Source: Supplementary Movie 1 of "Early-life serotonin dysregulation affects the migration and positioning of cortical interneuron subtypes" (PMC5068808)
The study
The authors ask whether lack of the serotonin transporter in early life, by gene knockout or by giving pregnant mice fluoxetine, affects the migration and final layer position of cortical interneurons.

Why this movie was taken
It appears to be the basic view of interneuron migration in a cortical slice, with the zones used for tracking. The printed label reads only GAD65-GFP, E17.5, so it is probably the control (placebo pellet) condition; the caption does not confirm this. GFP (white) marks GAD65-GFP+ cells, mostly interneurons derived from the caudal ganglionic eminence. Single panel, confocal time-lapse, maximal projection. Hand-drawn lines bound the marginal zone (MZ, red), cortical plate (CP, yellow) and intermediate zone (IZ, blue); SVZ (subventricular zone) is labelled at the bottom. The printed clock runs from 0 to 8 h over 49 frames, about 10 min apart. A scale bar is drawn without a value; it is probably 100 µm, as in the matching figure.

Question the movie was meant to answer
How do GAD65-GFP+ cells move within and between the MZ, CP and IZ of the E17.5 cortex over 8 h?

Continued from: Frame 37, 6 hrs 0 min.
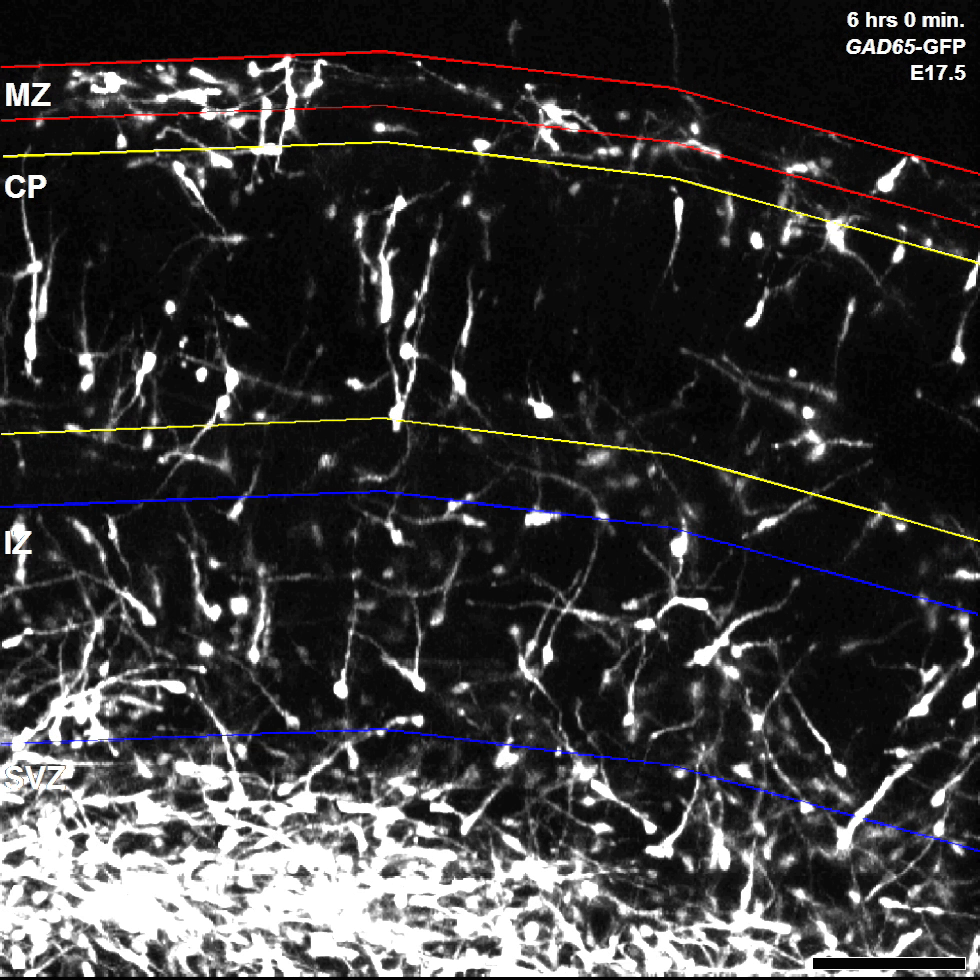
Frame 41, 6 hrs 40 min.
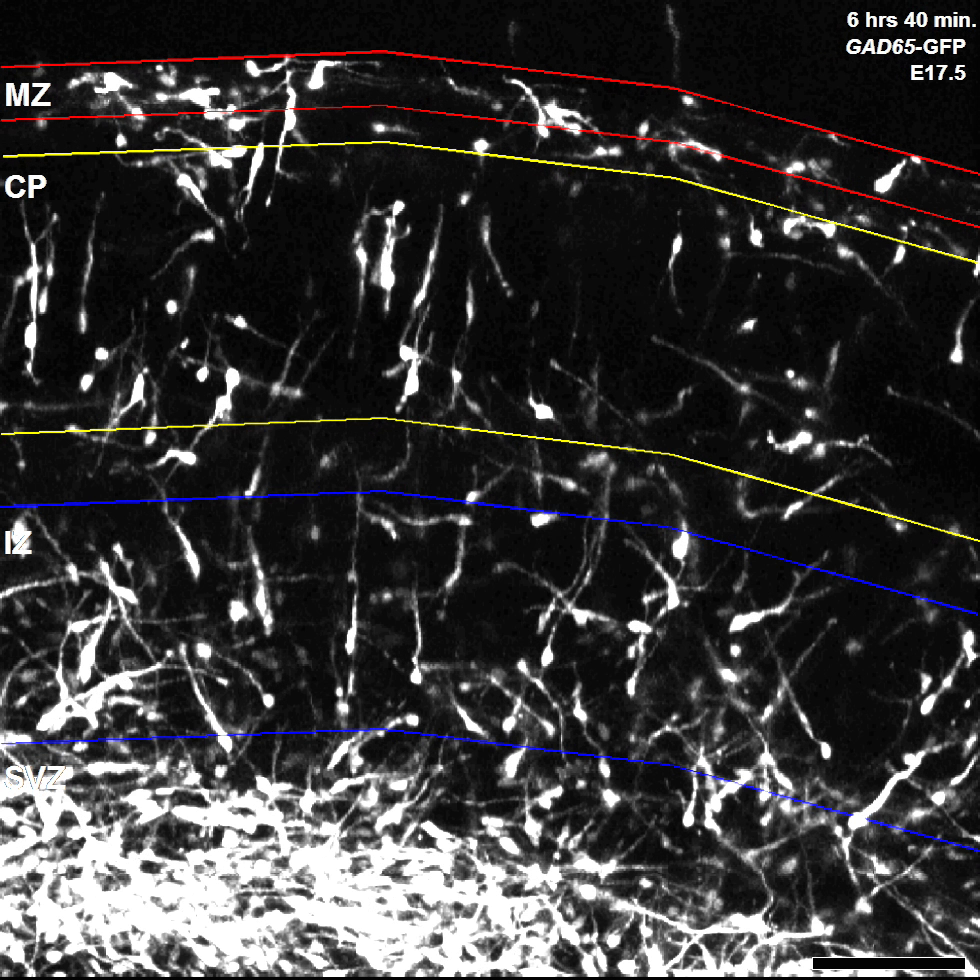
Interneurons are now leaving the superficial layers for the cortical plate, which earlier processes only hinted at. Just beneath the MZ, a cell that had slid some 45 µm parallel to the pia over about an hour and a half (if the bar is 100 µm) stops, then draws its body into the CP behind a lengthening inward process. This is a switch from tangential to radial travel, the step that in other work lets interneurons leave a stream and invade the CP (PMC4263148). Its neighbour's bulk also shifts inward. Farther along, a radial upper-CP cell slides about 25 µm toward the IZ.

Ascent continues. An SVZ cell lying sideways slides to its bend and turns up its radial process, and an IZ cell rounds a similar corner. Another IZ cell climbs roughly 30 µm. A soma at the CP's lower border barely moves for about 20 minutes, then rises some 15 µm, again fitting nucleokinesis.

A V-shaped IZ cell loses one arm as a body appears farther along that line toward the SVZ. This is probably a descending cell passing it, though branch retraction remains possible.

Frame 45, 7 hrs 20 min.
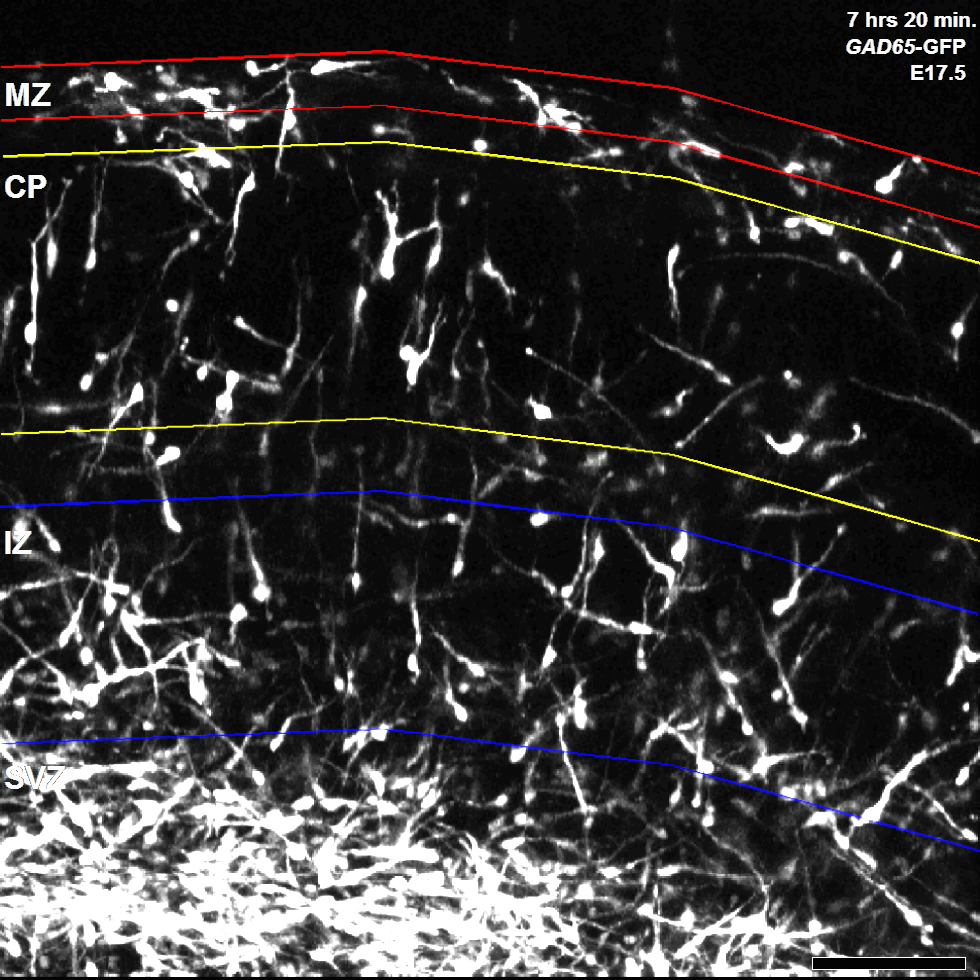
Interneurons show the phases of nucleokinesis more cleanly here. One long radial IZ cell keeps its soma almost still for 20 minutes, then climbs roughly 35 µm in the next 20 (if the bar is 100 µm). In a neighbour, the soma creeps ahead while a tail stays put and withdraws only in the last ten minutes. Rear release therefore seems to lag nuclear movement, although an overlapping cell could mimic it.

The SVZ border keeps feeding the IZ. A soma there slides up its radial process at about 65 µm/h without obvious pauses, and a second reaches the border behind a process that already bends. A mid-IZ cell advances about 30 µm obliquely and now points two arms toward the CP.

Beneath the MZ, the inward-turning cell now lies fully in the CP, but its neighbour's inward process shortens while its body stays, so an inward process does not commit a cell to leaving. Within the MZ, one cell swings parallel to the pia, perhaps resuming tangential travel.

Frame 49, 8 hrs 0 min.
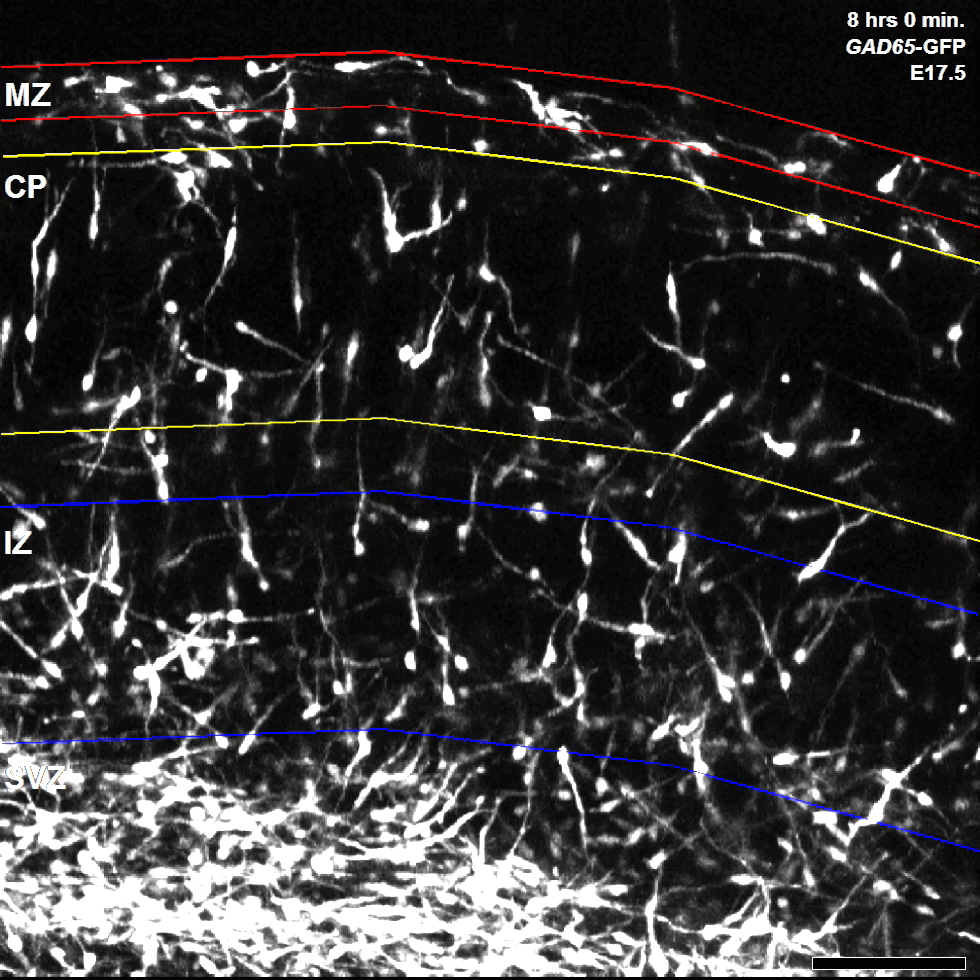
Interneurons face directional choices in this last interval, and two cells show different stages. A branched CP cell draws its soma up to its fork and still holds both arms, whereas an upper-IZ cell that had two arms advances roughly 28 µm along the oblique one (if the bar is 100 µm) and no longer shows the other. That fits branch selection, although overlap could mimic it.

Nucleokinesis recurs: a radial IZ soma waits ten minutes, jumps about 14 µm in the next ten, then slows. Its neighbour's body moves up, leaving a thin tail and a bead.

Inward traffic is strong as well. Two CP cells descend about 25-30 µm, another pushes its process from the CP toward the IZ, and a border cell extends into the SVZ before its soma follows. Meanwhile, a cell entering the MZ withdraws most of its CP tail.

Over eight hours, these zones therefore exchange cells both ways, with tangential detours, rather than passing them in one direction. Any serotonin effect would need comparison with treated or knockout slices.

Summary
Inhibitory interneurons spread through the E17.5 cortex by extending a leading process, selecting a direction, and then moving the soma along it. At 0 h a crowded SVZ stream and a thinner MZ band flank sparser IZ and CP cells. By 1 h cells climb from the SVZ while others descend through the IZ, and this exchange lasts all 8 h. By 2 h 10 min a descending IZ cell has brought its soma to its fork, kept one arm and withdrawn the other. Some somata wait and then jump, as at the SVZ border before 5 h 20 min and in the IZ near 7 h 10 min. This fits nucleokinesis, although others creep or glide evenly. Processes lead around corners (2 h 30 min, 6 h 40 min). Upper-CP cells enter the MZ between about 3 h 50 min and 6 h, and by 6 h 40 min a cell sliding beneath the MZ turns into the CP. After 6 h GFP signal in the IZ is about 20% above its start, while in the CP it is 15-20% below. Net supply from the SVZ without matching CP entry would fit, but focus changes or bleaching could contribute. Speeds reach about 65 µm/h, if the bar is 100 µm.

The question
The movie answers this partly. Cells move radially, obliquely and tangentially within the CP and IZ, and both ways across zone borders. SVZ-to-IZ crossing is clearest at 1 h, 3 h 10 min and 6 h, opposed by descent at 1 h and 2 h 30 min. Entry to the CP is seen near 2 h 30 min, before 3 h 50 min (a cell that took about 3.5 h from the mid-IZ, at roughly 40 µm/h) and at 6 h 40 min; CP-to-MZ movement from 4 h 30 min to 6 h; inward movement at 6 h 40 min and 8 h. Within the MZ most cells barely shift, and the paper's tracked view of the same slice also marks two MZ cells that hardly move, but crowding and projection hide paths there and in the SVZ. Net flux and zone-specific speeds need tracking in many cells. Loss of serotonin receptor 3A lowers both IZ-to-cortex entry and speed in GAD65-GFP cells (PMC4263148), so these are natural measures to compare in treated or knockout slices.

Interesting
First, some cells stay parked while neighbours migrate past: at least seven bright somata in the MZ, just below it, in the CP and in the upper IZ stay within a few micrometres from 0 to 8 h. They could be settling early, pausing for long periods, or unhealthy. I am confident they are immobile, not why. Longer imaging with a death marker, then staining for subtype and maturation markers, would separate these.

Second, cells moving in the same or opposite directions seem to use the same line in the deep IZ (2 h 30 min, 3 h 10 min, 5 h 20 min), one soma even outrunning another. They may follow a shared axon, radial fibre or another interneuron. Confidence is moderate for the shared line and low for its nature, because projection overlays depths. Labelling those substrates and imaging at higher axial resolution would test it.

Third, some somata pause and jump while others climb evenly (5 h 20 min, 7 h 20 min). This could reflect different cell types or motor states, or jumps too frequent for ten-minute sampling; cultured interneurons from the medial ganglionic eminence make about 2.5 jumps an hour (PMC7642122). Confidence is moderate. One-minute imaging with centrosome and nuclear labels, plus myosin II inhibition, could distinguish these.

